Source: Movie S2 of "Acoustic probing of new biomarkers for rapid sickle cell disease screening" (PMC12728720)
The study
The authors use surface acoustic waves (SAW) to apply acoustic force and heat to small samples of human whole blood or plasma in a microfluidic chip, and compare samples from healthy donors and donors with sickle cell disease.

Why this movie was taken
It shows a plasma sample during the SAW protocol. Plasma was separated from cells by centrifugation, diluted 1:1 in PBS and injected into a PDMS channel (1 mm wide, 80 µm high) on lithium niobate. Identical transducers on either side of the channel create a one-dimensional standing wave, and the standard protocol (1.5 W, about 20 MHz) heats the channel from about 21 to 90 °C in roughly 110 s. The view is label-free brightfield, 10× objective, in greyscale, single panel, recorded at 2.5 frames per s. The printed clock (min:s) runs from 00:00 to 01:59; the authors also overlay text labels. There is no scale bar or temperature readout. The donor type is not stated for this movie.

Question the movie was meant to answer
Does the appearance of the plasma in the channel change during SAW application, and if so when, where and how?

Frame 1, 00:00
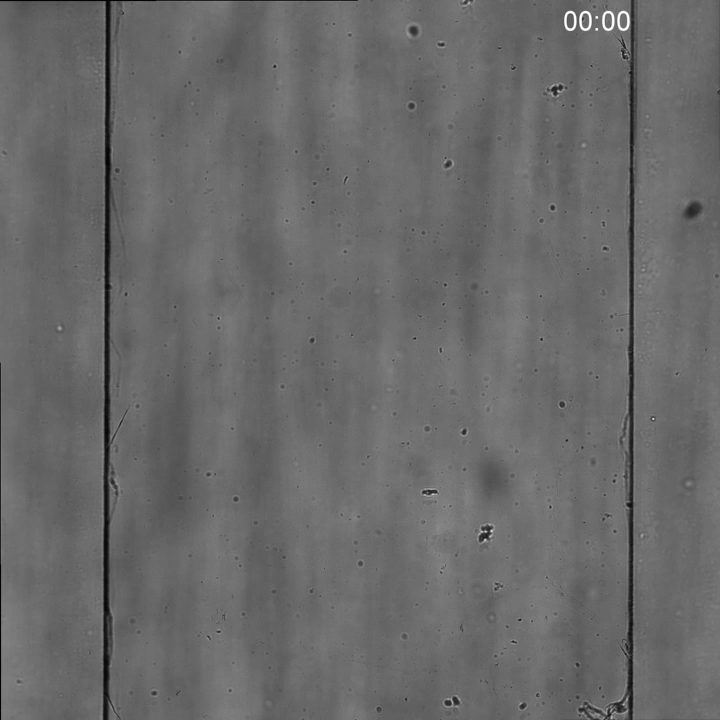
Human plasma, diluted with an equal volume of PBS, fills the channel between the two PDMS walls. It is a solution of albumin, immunoglobulins, fibrinogen and many minor proteins, which stay folded and dispersed because their charged, hydrated surfaces keep hydrophobic cores buried. Single proteins are a few nanometres across, so they scatter too little light to be seen in brightfield; only cells, debris or large protein aggregates give contrast.

The protocol will challenge this stability with heat and a standing acoustic wave. In other work, fibrinogen begins to unfold at roughly 50-55 °C and albumin and the immunoglobulins mostly at about 60-80 °C; exposed hydrophobic segments and thiols then let proteins aggregate or gel. The acoustic field may separately push suspended particles toward pressure nodes or antinodes.

At clock 00:00 the proteins appear to be still dissolved: the fluid is as clear as the PDMS outside it, with no network or turbidity. The sparse dots and few small clusters are probably platelets, residual cells or debris that survived centrifugation, though some may be stuck to the channel surfaces. They lie scattered without evenly spaced lines, so nothing yet shows acoustic patterning. The fibrous scraps along the walls are present from the start and cannot be attributed to heating.

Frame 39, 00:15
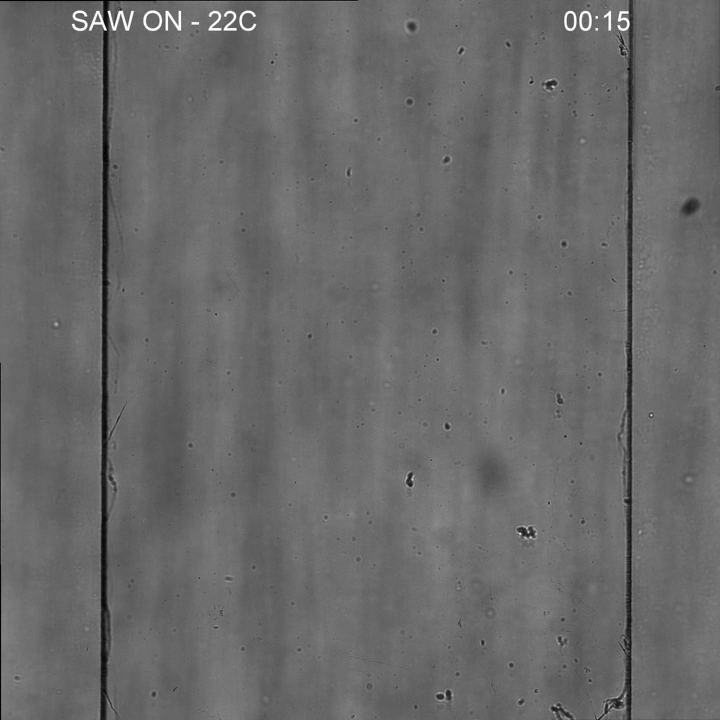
Once the SAW comes on, it moves the suspended particles, while the plasma proteins probably stay folded and dispersed. The particles sit almost still, so there is little background flow, until the SAW label (marked 22 °C) appears just after 00:08; motion starts within about half a second of it. Several loose particles, including the rod-like cluster in the lower channel, first jump some 30-45 µm along the channel. By 00:15 the large clump beside it has travelled roughly 80 µm sideways toward the nearer wall while turning, and the rod-like cluster has shifted the opposite way and swung from across the channel to along it.

Opposite directions rule out simple channel-wide flow. Radiation force and torque are likely causes, probably with acoustic streaming: at 20 MHz, nodes should lie about 100 µm apart, so the clump moved farther than the nearest node alone would require. Particles that barely move, allowing for a slight shift of the whole view, are probably stuck to a surface.

No clear regular lines have formed across the channel yet. The plasma remains clear, as expected well below protein-unfolding temperatures, so this early response is mechanical rather than thermal.

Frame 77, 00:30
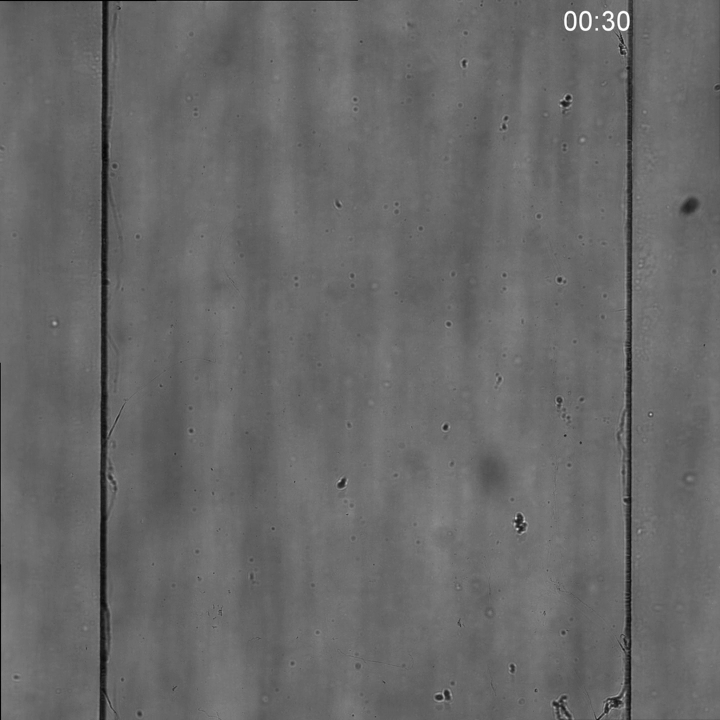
The standing wave is now sorting the suspended particles into lines, while the plasma proteins probably remain folded and dispersed. By 00:30 many small particles sit in sparse lines along the channel, roughly 100 µm apart when the 1 mm channel width serves as the scale; others still lie between lines, so the order is weak. The spacing matches the half wavelength expected at 20 MHz, so radiation force probably drives the sorting. Stiff, dense cells and debris normally collect at pressure nodes, although the movie does not map pressure. Several particles have formed pairs or short chains within a line, perhaps through scattered-sound attraction.

Larger clusters turn lengthwise, including the big clump. The rod-like cluster lingers near one line until about 00:25, then crosses roughly one spacing within a few seconds, so its trapping is incomplete; streaming or a shifting field could explain the jump.

No turbidity or network appears. Heating of such a chip is usually fastest at first and then slows, so the plasma is probably in the low to mid 40s °C, warmer than a straight-line rise would give but still below fibrinogen unfolding.

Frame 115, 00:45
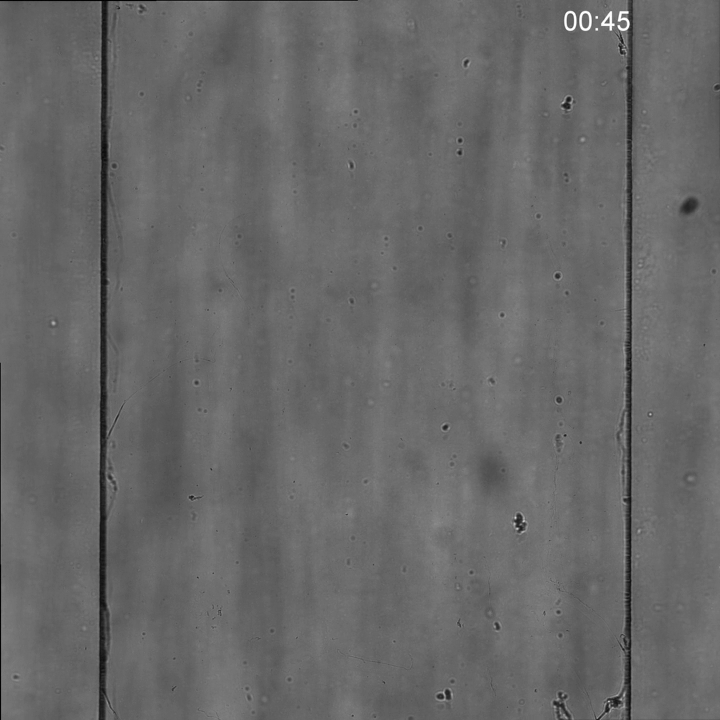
The standing wave keeps particles in lines, but larger ones still jump between lines, while the plasma proteins form no visible aggregate yet. What is probably the rod-like cluster bends crosswise at about 00:32, then moves nearly 300 µm, almost three line spacings, toward the wall farther from the big clump by 00:38. It then stays on a new line. A particle pair also shifts roughly one spacing, mostly between 00:35 and 00:38, and holds there. The big clump stays put, so it is either stably trapped or stuck to a surface.

Within the lines, some particles drift one way along the channel and others the opposite way, so through-flow alone cannot explain this; acoustic streaming probably overcomes the trapping locally. Near the clump-side wall, loose particles gather into a compact chain, consistent with short-range acoustic attraction rather than protein gelation.

No clear haze or network is visible. With heating fastest early on, the plasma is probably in the mid-50s °C, which is already within the range where fibrinogen unfolds in slow-scan calorimetry of plasma (about 51 °C, PMC9405568). Fibrinogen may therefore be starting to unfold and cluster, in particles still too small to see, although such fast heating can push visible aggregation to a higher temperature.

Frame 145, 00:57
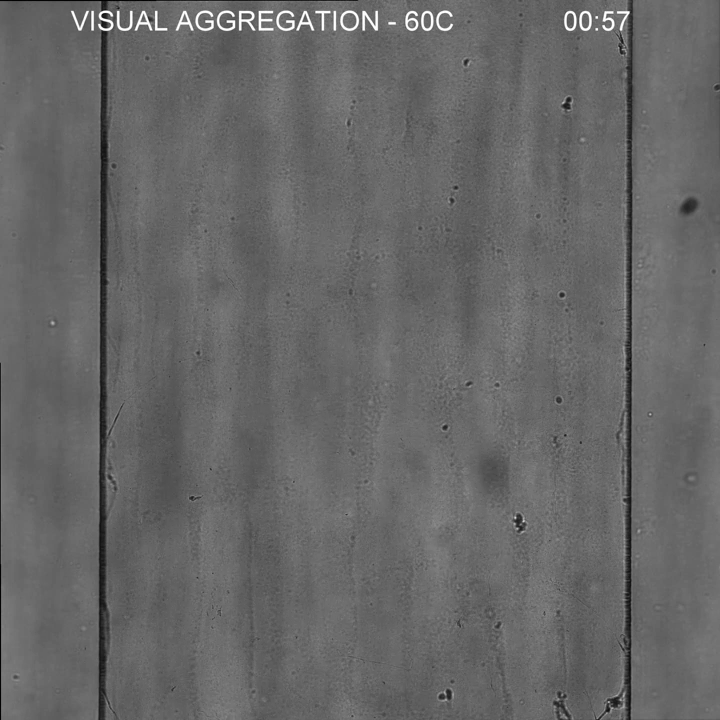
The plasma proteins have begun to aggregate, and the standing wave is probably arranging the aggregates as they grow. A very faint dimming starts at about 00:46, first from mid-channel toward the big-clump side. Grain is visible around 00:49-00:51, clear by 00:53 and coarser by 00:57, in the channel but not in the surrounding PDMS. The early haze is diffuse: the spaces between lines also dim until about 00:57, though much less than the lines. Many patches form lengthwise bands and threads, roughly 100 µm apart or multiples of that, matching the particle lines. Dissolved proteins are too small to be trapped, but radiation force rises with volume, so clusters can be gathered once they near micrometre size.

The authors' 60 °C label appears at 00:49, just after the dimming starts, so onset probably lies in the upper 50s °C. Fibrinogen, which unfolds near 51 °C in plasma calorimetry (PMC9405568), is a likely first contributor, perhaps joined by albumin (about 62 °C there); brightfield cannot identify them.

Two loose particles near the grain stop moving by about 00:51-00:53. Local thickening could hold them, but so could acoustic trapping or surface sticking; a channel-wide gel is not shown.

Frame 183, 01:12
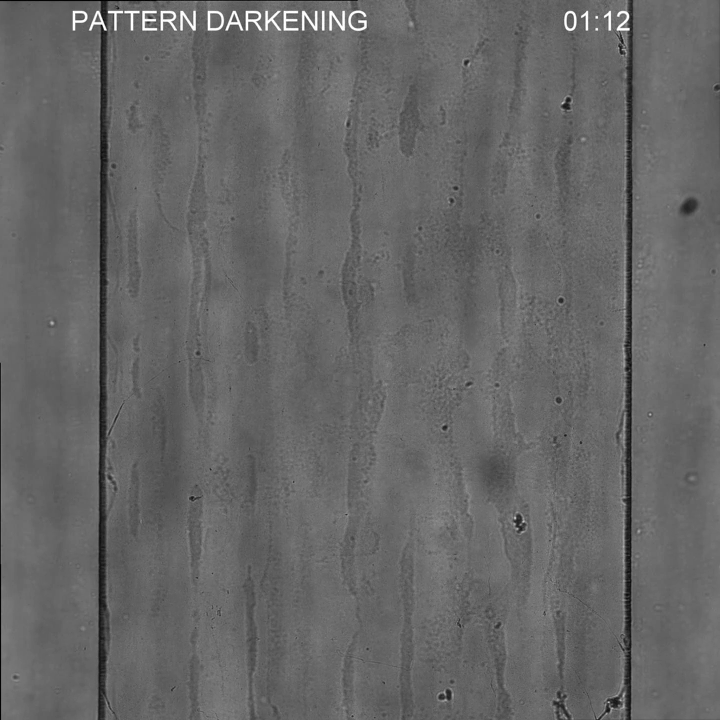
The aggregated protein is consolidating into denser, more continuous material, held in the pattern set by the standing wave. Loose grain fills in along the lines and gains smooth edges by about 01:02-01:05. The bands darken steadily, without shifting sideways, and their contrast roughly doubles between 00:57 and 01:12. Over the same time the faint haze between them clears by about half, as expected if early aggregate is being collected into the lines rather than only growing there. The bands are broken lengthwise, roughly 20-40 µm wide and on average about 100 µm apart, which supports half-wavelength trapping. From mid-channel toward the big-clump side, some patches remain granular, so local heating, field strength or protein supply probably varies.

The darkening suggests that more protein is packed into each band, scattering or refracting more light, although focus also affects the contrast. The plasma is probably near 70 °C, where albumin and immunoglobulins could join fibrinogen through hydrophobic contacts and disulfide exchange.

One particle that drifts about 10 µm along its line stops by about 01:05, and most others stay fixed. This fits local gelation, but trapping or sticking remains possible. The clearing gaps argue against a uniform, visible coagulum across the channel, but cannot exclude a fine, transparent gel.

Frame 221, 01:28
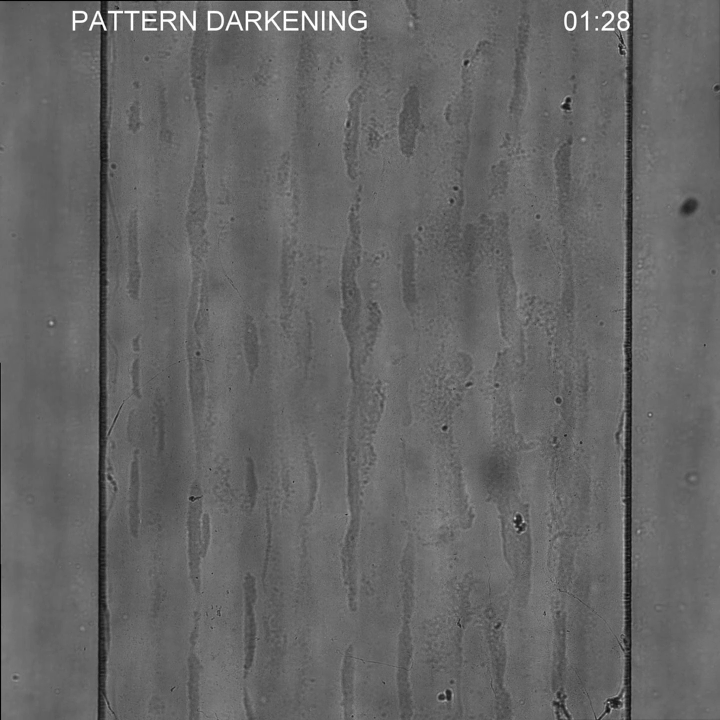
The aggregated protein is still being reshaped, then largely sets into dense, sharply bounded bodies along the lines. Between about 01:15 and 01:20, fine threads and loose grain beside the central band shift and condense: a lumpy flank builds on the band, and a lens-shaped patch forms one line over. After about 01:22 these outlines hardly move while the contrast keeps rising, so growth is probably now mostly packing and crosslinking in place.

Some bands have also separated lengthwise. The central one now has gaps of roughly 20-60 µm where thinner material had linked its segments. Cohesion, gel shrinkage with water expelled, or uneven acoustic force along the line could each pull material apart this way.

The plasma is probably in the mid-70s °C, where albumin and immunoglobulins unfold extensively in other work. Fixed particles beside moving material may simply be stuck to a surface, which weakens them as evidence for gelation. The gaps between bands stay comparatively clear, and a granular patch persists, so consolidation remains uneven.

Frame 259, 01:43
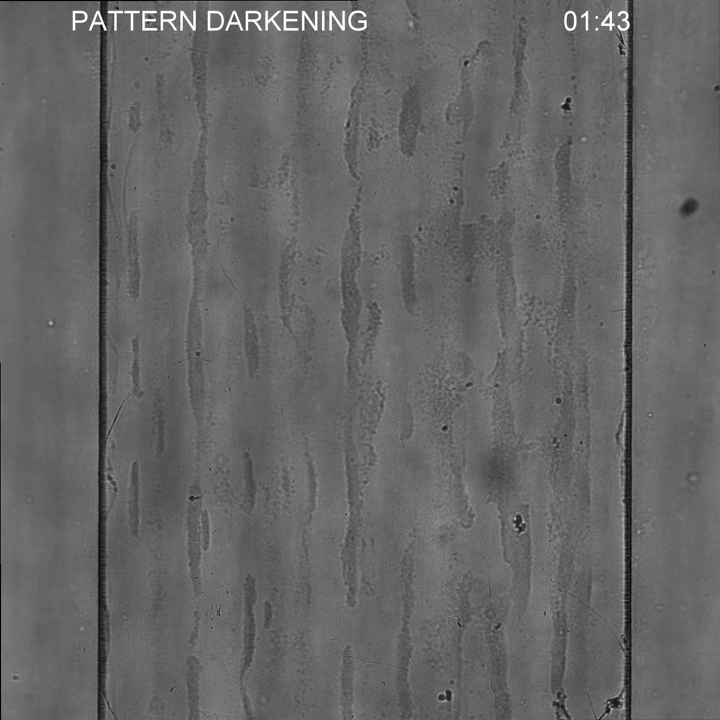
The dense protein bodies are now largely set, while thinner aggregate between them is still being remodelled. The central band, its lumpy flank and most other large bodies keep their outlines and gaps. They go on darkening, by roughly 15%, until about 01:38 and then level off, so packing has probably slowed only in the last few seconds.

Change is concentrated in faint material near the wall farther from the big clump and toward mid-channel. Near that wall, two short segments join into one body by about 01:38. A rounded patch beyond their end shrinks and is drawn against them, then a fine wisp leaves and drifts along the wall until about 01:42. One line inward, a thin thread fades and by about 01:34 a compact lens appears just beyond its end. Nearby, a granular strip becomes a smoother-edged body. Weakly crosslinked aggregate could still be collected by radiation force or streaming, or drawn together by cohesion.

The plasma is probably in the 80s °C. Albumin and most immunoglobulins should be unfolded, although IgG and transferrin have a further transition near 86 °C in calorimetry (PMC9405568). Clear gaps alone cannot exclude a fine, transparent gel, but the drifting wisp and continued remodelling argue against a rigid gel throughout the channel.

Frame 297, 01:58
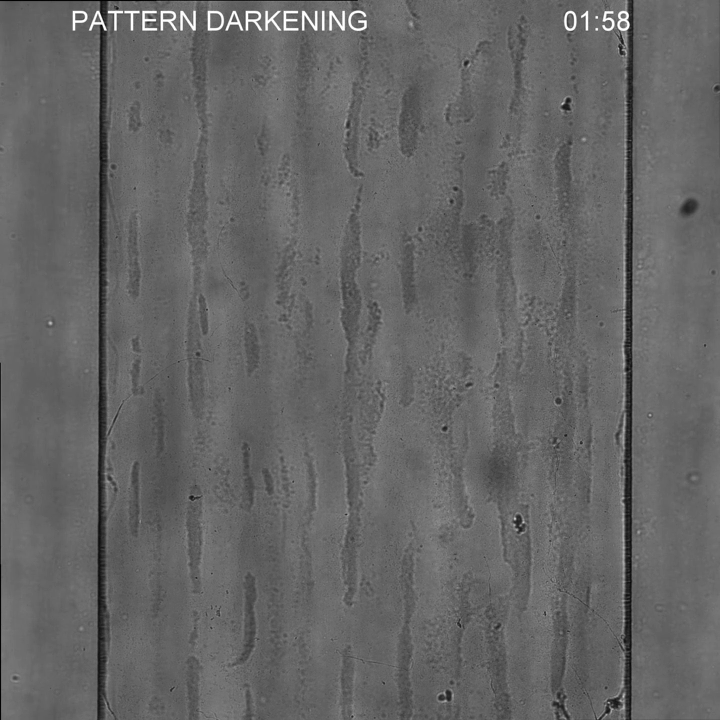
Most large protein bands hold, but looser material starts to move before a sudden flow along the channel separates firmly held bodies from loose ones. From about 01:46 to 01:54 one small dense body creeps about 45 µm along the edge of its band; a second creeps about 25 µm the same way by 01:52, then slips back slightly. Meanwhile the thin link at the end of a long band fades, and the strip that had looked smooth-edged becomes granular again, so that consolidation was not lasting.

At about 01:57 the flow sets in abruptly, carrying the two bodies about 180 and 160 µm within 0.4 s. By 01:58 they have slid about 360 and 240 µm in all during the flow, keeping their size and shape. A fainter body near mid-channel shifts about 60 µm the same way. The long band is left with a hooked tail, faint threads vanish and a body near the wall splits.

The shared direction suggests bulk flow, perhaps from a pressure change, thermal contraction or the SAW switching off; the nominal 110 s run would end about now, but no label confirms it. A one-dimensional standing wave mainly resists sideways motion, so lengthwise slippage fits. The large bands stay put, probably crosslinked and stuck to the channel surfaces, whereas parts of the gaps remain fluid near 90 °C.

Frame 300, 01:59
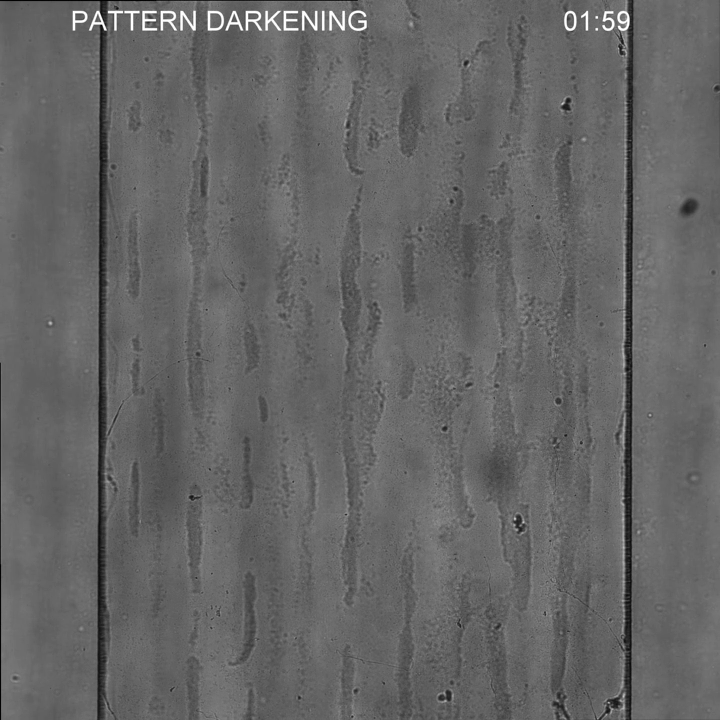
The fluid in the channel keeps flowing and carries the few loose protein bodies along, while the large coagulated bands hold fast. The flow strengthens again at the very end. The two small dense bodies move along the channel away from the big clump, about 260 and 140 µm in roughly 1.2 s, and both cover more than half that distance in the last 0.4 s. Their shared acceleration points to a pulse of bulk flow, though the movie does not show its cause.

One body slides over the edge of a fixed band without displacing it, so the band probably occupies only part of the 80 µm channel height, leaving fluid above or below. Both bodies keep their shape, as expected of firmly crosslinked aggregate. The fainter mid-channel body moves only about 20 µm, so it is probably partly anchored.

The pattern remains at the end of the movie, but no cooling is shown, so its irreversibility is untested here.

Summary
Heat makes dispersed plasma proteins unfold and aggregate, while a standing wave probably determines where the aggregates collect. At 00:00 the diluted plasma is clear, with scattered particles. Just after SAW starts at about 00:08, radiation force, probably with acoustic streaming, moves and turns particles. By 00:30 many sit in sparse lines about 100 µm apart, the half wavelength expected at 20 MHz, although some still jump between lines until about 00:38.

A faint dimming starts at about 00:46, and protein grain is visible by 00:49-00:51 and clear by 00:53, near the authors' 60 °C label. It gathers along the lines and gains smooth edges by 01:02-01:05. The bands darken steadily from onset until about 01:38, probably by packing and crosslinking, while the thin early haze between them clears. Large bodies are mostly set after 01:22, while thinner material is still remodelled. From about 01:46 a few loose bodies creep, and at about 01:57 a flow of unknown cause sweeps them away, but the large bands hold.

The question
Yes: the plasma changes from clear fluid to fluid holding dense, lengthwise protein bands. The movie answers when, where and how it looks clearly for this sample, but the cause only partly. Frames at 00:00 and 00:30 show particle sorting without visible aggregation; 00:49-00:57 show onset; 01:12 shows darkened bands; 01:43 and 01:59 show their persistence. The change is confined to the channel and is uneven, with comparatively clear gaps and granular patches, especially from mid-channel toward the big-clump side, where the haze also starts. In the authors' whole-blood movie, red cells form lengthwise patterns within about 2 s of SAW starting at a labelled 22 °C, so sound can pattern suspended bodies before appreciable heating. Protein identity, continuous temperature and reversibility are not shown. Without heat-only or sound-only controls on plasma, the two effects on aggregation cannot be separated, and one sample of unstated donor type allows no disease comparison.

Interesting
First, diffuse haze and grain precede smooth bands by about 10-15 s, and the haze between lines clears as the bands darken. This suggests that aggregate forms widely and is then collected. Fibrinogen, which unfolds near 51 °C in plasma calorimetry (PMC9405568), may aggregate first, with albumin and immunoglobulins joining later. The sequence is clear; collection is likely and the identities are a guess. Compare fibrinogen-depleted plasma, purified proteins and labelled fibrinogen or albumin, with calibrated temperature.

Second, large bands resist the late flow, while small bodies slide, one of them across a band's edge. Bands may be surface-anchored and fill only part of the channel height, with fluid remaining around them. I am fairly confident about the mobility difference, less about anchoring. Confocal sections, controlled flow, coated walls and tracer beads would test this; cooling would test permanence.

Third, most bands match the particle lines, but some strips and flanks lie between them. Red cells in the whole-blood movie also form extra lines, on average about 58 µm apart, so the field itself may hold intermediate trapping positions, perhaps at another height; streaming or local field variation could also place protein there. The offset is moderately clear; its cause is open. Map field and flow with beads, and compare heat-only, travelling-wave and shifted-frequency runs.

